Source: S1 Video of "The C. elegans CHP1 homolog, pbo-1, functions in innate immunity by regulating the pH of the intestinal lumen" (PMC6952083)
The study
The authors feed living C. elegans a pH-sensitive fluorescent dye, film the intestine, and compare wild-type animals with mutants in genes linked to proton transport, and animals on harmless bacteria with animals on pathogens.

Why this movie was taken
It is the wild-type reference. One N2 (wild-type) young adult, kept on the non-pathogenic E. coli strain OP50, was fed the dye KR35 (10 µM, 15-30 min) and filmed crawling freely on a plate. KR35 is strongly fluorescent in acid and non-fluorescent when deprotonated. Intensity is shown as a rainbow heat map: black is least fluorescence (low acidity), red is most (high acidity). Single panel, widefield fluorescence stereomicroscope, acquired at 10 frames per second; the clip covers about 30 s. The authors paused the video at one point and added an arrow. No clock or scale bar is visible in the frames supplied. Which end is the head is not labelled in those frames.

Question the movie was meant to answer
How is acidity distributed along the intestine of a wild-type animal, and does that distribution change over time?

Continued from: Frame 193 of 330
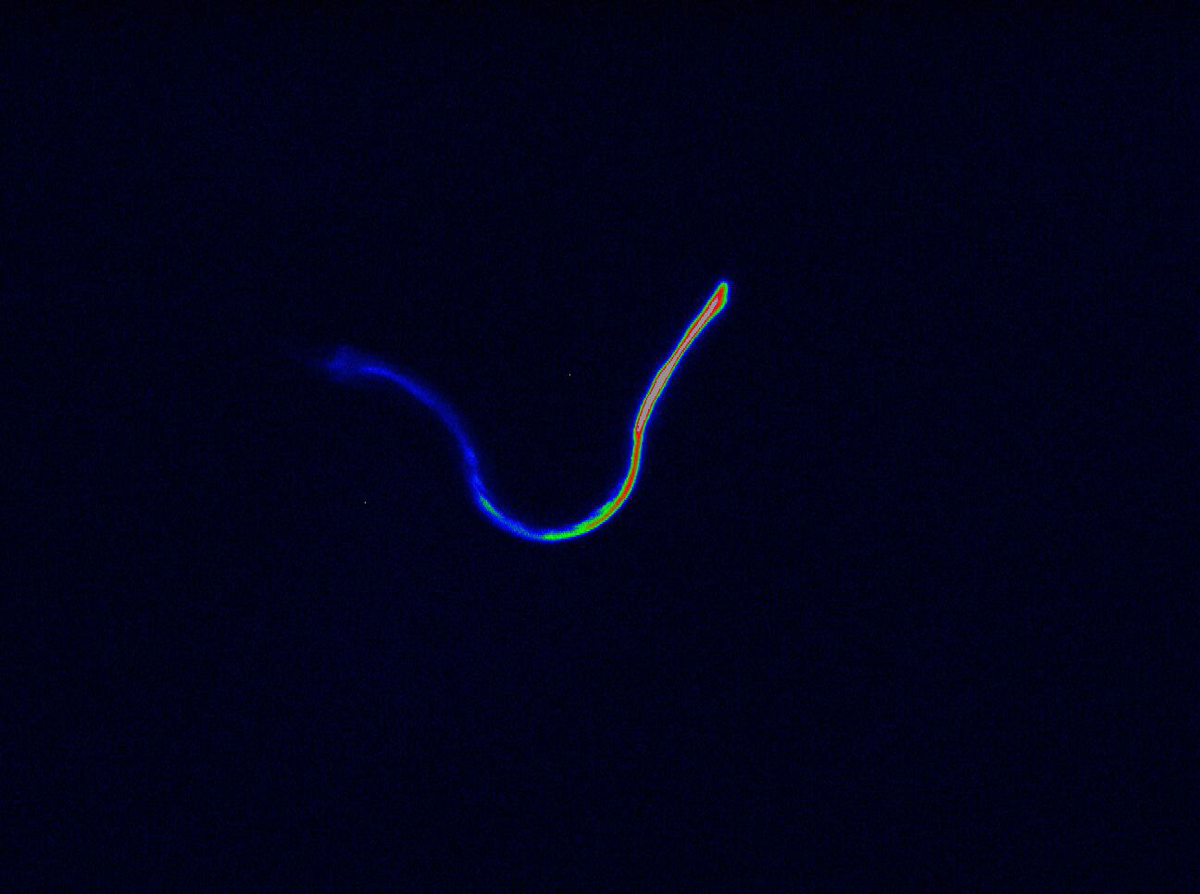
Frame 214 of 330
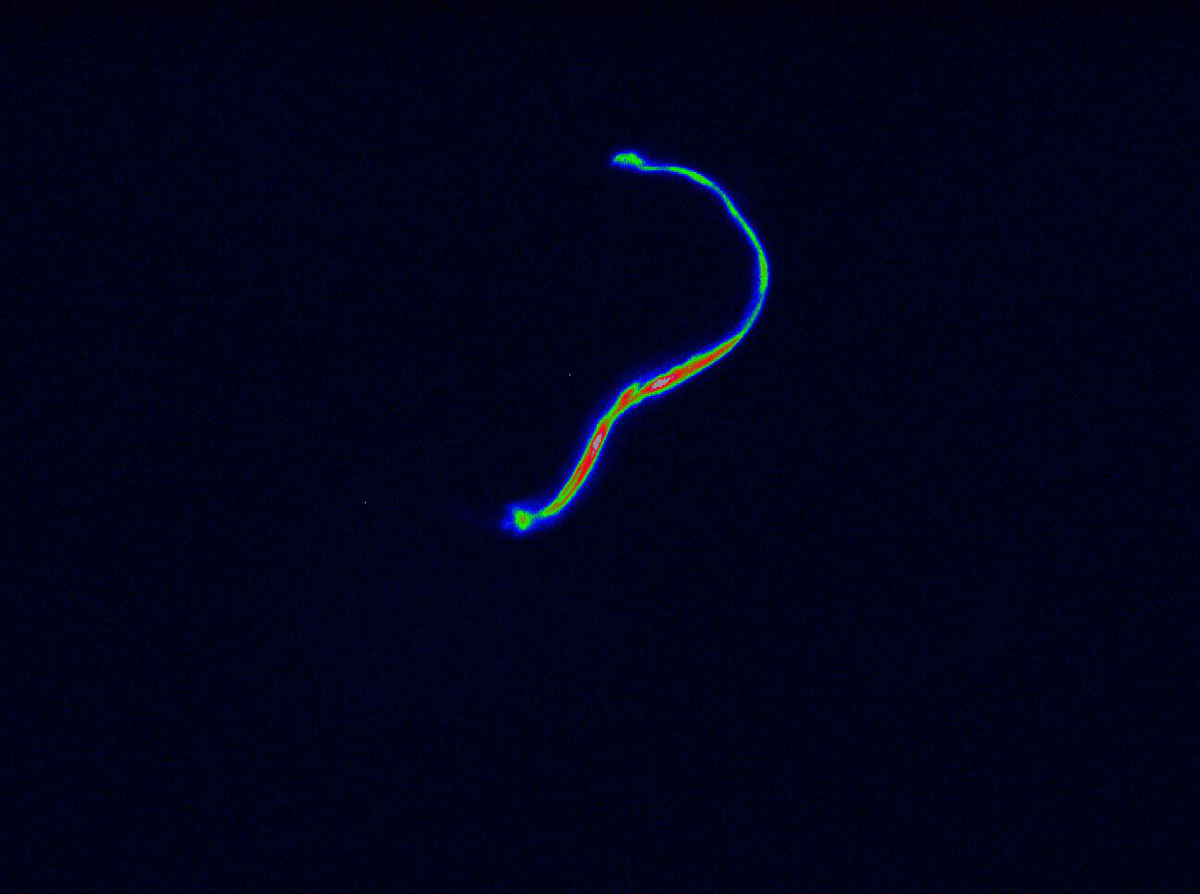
Acidic fluid fills the anterior gut a second time, inverting the posterior-weighted pattern. KR35 first brightens behind the fall while the worm still edges forward, then spreads through the weak segment, reaching almost to the front by 0.7 s. The terminal patch lights by 1 s, peaks around 1.4 s, then partly dims while the gut behind it rises to the top of the heat map. The posterior falls from off-scale to a thin intermediate thread, and the signal summed along the gut rises only modestly. This opposite change again favours forward displacement of acidic fluid, although proton transport could contribute and blur may lower some values.

The small fork at the former fall keeps its distance from the patch as signal passes, supporting a lasting feature of the lumen that fluid can cross.

The worm starts to back up, bending tail-first, within about 0.1 s of signal entering the weak segment, much as in the earlier surge. This time the gut trace also shortens by about 6%. That fits the posterior body contraction that drives contents toward the pharynx when defecation begins (PMC9492717), though posture may contribute; I see no expulsion. The two surges are about 12.4 s apart, too close for successive 45-50 s defecation cycles, so reversal squeezing could explain at least one.

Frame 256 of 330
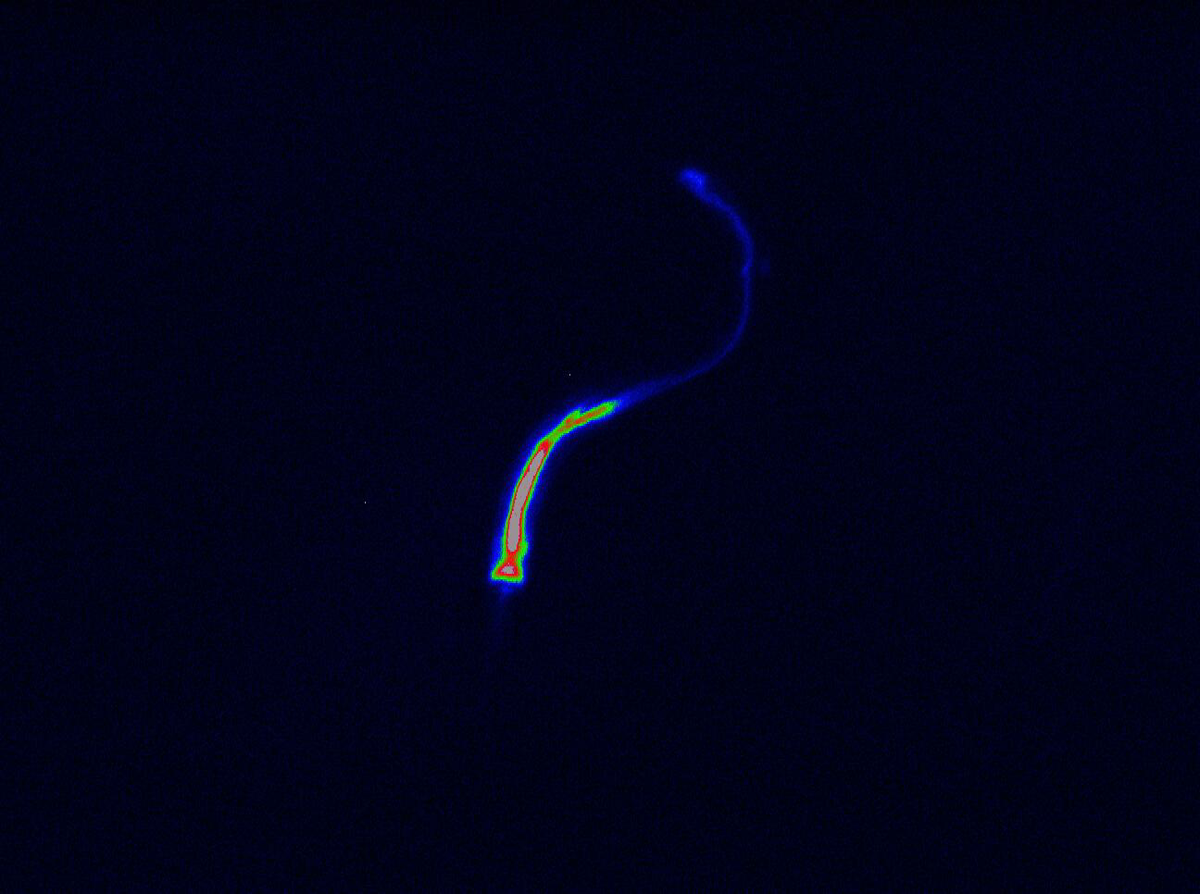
The second anterior transition now goes to completion, concentrating almost all the acid signal in the front of the gut. Within about 0.6 s KR35 exceeds the top of the heat map in the anterior gut and in the terminal patch, and by 0.8 s the posterior has fallen to a barely visible thread. The rear edge of the strong signal then creeps forward to just behind the lasting fork, and the mid-gut fades.

This opposite change favours fluid moved forward, but posterior cells taking up luminal protons could also darken dye left there. Reversal squeezing cannot by itself hold this state, because the worm has resumed forward movement and the front stays acidic. The gut trace stays about 9% shorter than just before the surge, which would fit a body contraction. This is therefore the better candidate for the defecation cycle's transition.

The authors' arrow marks the frontmost gut, and their captions to companion movies call such an arrowed pause the maximum anterior transition. The pause holds one image for about 3 s, so this interval covers only about 1.2 s of the animal's time. I see no expulsion.

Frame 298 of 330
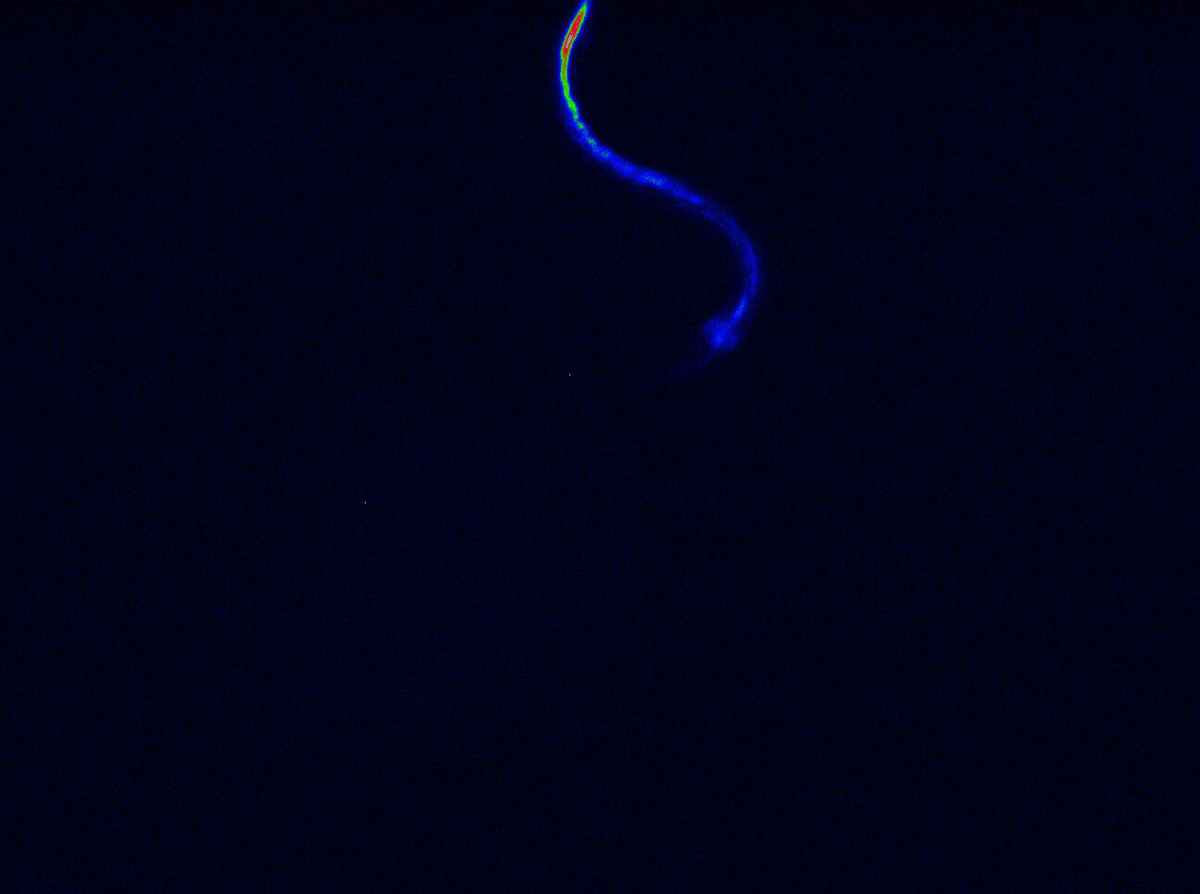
The anterior acid transition ends and acid signal returns to the mid-to-posterior gut, in two unlike steps. Over the first 2.4 s the front loses about two thirds of its KR35 signal: the patch dims and the thread behind it becomes patchy, leaving the brightest spot near the lasting fork. Only a small part reappears elsewhere, as faint streaks in the mid-gut, while the posterior stays almost dark. The signal summed along the gut falls by about two fifths. That makes partial neutralization in the front, or loss of dye, more plausible than simple backward drainage, though lumen narrowing or focus could hide some signal.

The worm then backs far along its own track. The patch relights within about 0.3 s, as at the start of both earlier reversals. A bright packet then runs tailward over more than a third of the gut's length in about 0.8 s, first with little change in summed signal, so fluid moving backward probably dominates this step. Because the reversal continues meanwhile, reversal alone does not set the direction of flow. The gut trace also lengthens again, which fits relaxation and the tailward flow known to follow forward flow in defecation (PMC9492717). By the end the front is weak and the stretch at the edge of the field again reaches the top of the heat map. The tail is out of view for the last 0.7 s, so an expulsion then would be missed.

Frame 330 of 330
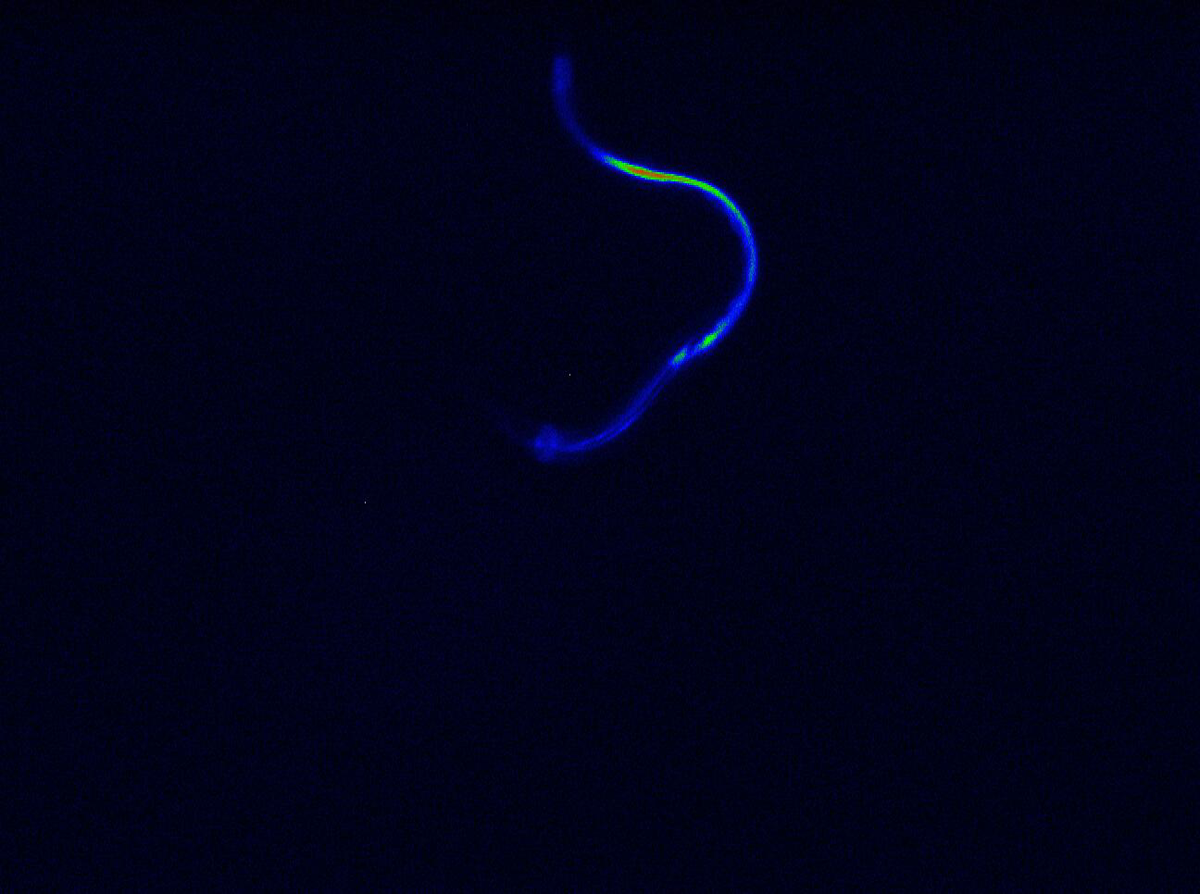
The gut rebuilds its resting acid gradient after the anterior transition, though its hindmost part has not recovered. For the first two seconds, as backing ends and steady forward crawling resumes, the strong KR35 stretch keeps a nearly fixed front edge in the tissue, and the gut ahead stays weak. Within about another half second, signal crosses that edge and reaches the lasting fork, where small bright spots form and grow. The brightest stretch behind has meanwhile dimmed from off-scale to below the top of the heat map. Such stepwise forward filling favours fluid passing successive narrowings, though local acidification could add to it. The front and its patch stay dim.

As the tail re-enters the field, roughly the last fifth of the gut proves weak, so the refilled stretch is mid-to-posterior. The hindmost lumen may be less acidic or hold little dye; expulsion out of view cannot be excluded.

Overall, this wild-type gut usually keeps its front weakly fluorescent and its mid-to-posterior strongly acidic, but transiently inverts that pattern. Intensity alone cannot separate fluid movement from proton transport.

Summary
The intestinal cells enclose one continuous lumen, where KR35 fluoresces in acidic fluid. From other work, V-ATPases help acidify the lumen, and a calcium-driven defecation rhythm moves both protons and contents. In this young adult, the gut usually keeps its mid-to-posterior strongly fluorescent and its front weak, with a steep fall between them. Brief dimmings, as at 2.1 s, were motion blur.

At about 7.5-8.8 s, as the worm reversed, signal surged into the anterior gut while the posterior only partly dimmed; the resting pattern was back by about 10.3 s. The posterior then strengthened until 19.2 s. From about 19.8 s, again with a reversal, signal filled the front and this time left the posterior nearly dark. The authors' 3 s pause falls in this event, so later label times overstate elapsed time by 3 s. The front then lost most of its signal with little gain elsewhere. During a third reversal (labels 28.0-29.9 s) the front relit briefly and a bright packet ran tailward into the mid-to-posterior. The gradient was rebuilding at the end, with the hindmost gut still weak. Fluid displacement and proton transport probably both contribute.

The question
The movie answers partly. Fluorescence, and so probably acidity, is uneven: strongest in the mid-to-posterior gut and weak in front (frames 1, 54, 193). The distribution does change, clearly: signal moves transiently to the anterior, partly in frames 54-96 and almost completely in frames 193-256, then returns (frames 256-330). Only the second event resembles the published maximum anterior transition, which lasts 3-7 s about every 50 s (PMC9374441). Corrected for the pause, the front stays strongly lit for about 4 s. The front is inferred from forward crawling and head swinging, not labelled.

The movie does not give pH values. KR35 is half-protonated at pH 3.5 and dark above about 5.5 (PMC9374441), so a dim stretch need not be neutral; it may also hold less dye. A wider lumen looks brighter, and the brightest stretches exceed the scale. One animal over about 30 s, with no visible expulsion and the tail out of view for part of the return, cannot establish a period or tie the transitions to defecation.

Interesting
1. *Every clear reversal lit the front.* Two surges about 12.4 s apart, and a brief third relighting, each began within a few tenths of a second of backing up. The first two are too close for successive 45-50 s cycles. Reversal squeezing may explain the small surge, but the large one persisted into forward crawling with the gut about 9% shorter, as a defecation contraction might cause. I am confident of the timing, not the cause. Film several cycles with intestinal calcium imaging and brightfield scoring of body contractions and expulsion, including reversals between cycles and defecation-rhythm mutants.

2. *A lasting boundary in the lumen.* The steep fall and its small fork kept their place in the tissue, and signal crossed them during surges. A narrowing or cell-ring junction could hold acidic fluid back. Its persistence is fairly certain, its nature a guess. Image KR35 with an apical membrane marker and a pH-insensitive luminal dye.

3. *Two kinds of anterior clearing.* After the second surge the front dimmed for over two seconds while the signal summed along the gut fell by about two fifths; the later tailward packet began with little change in the sum. The first looks like local neutralization or dye loss, the second like fluid flow, but focus, lumen width and the clipped scale could mislead. Ratio KR35 to a pH-insensitive co-fed dye in immobilized worms, then compare proton-transport mutants.

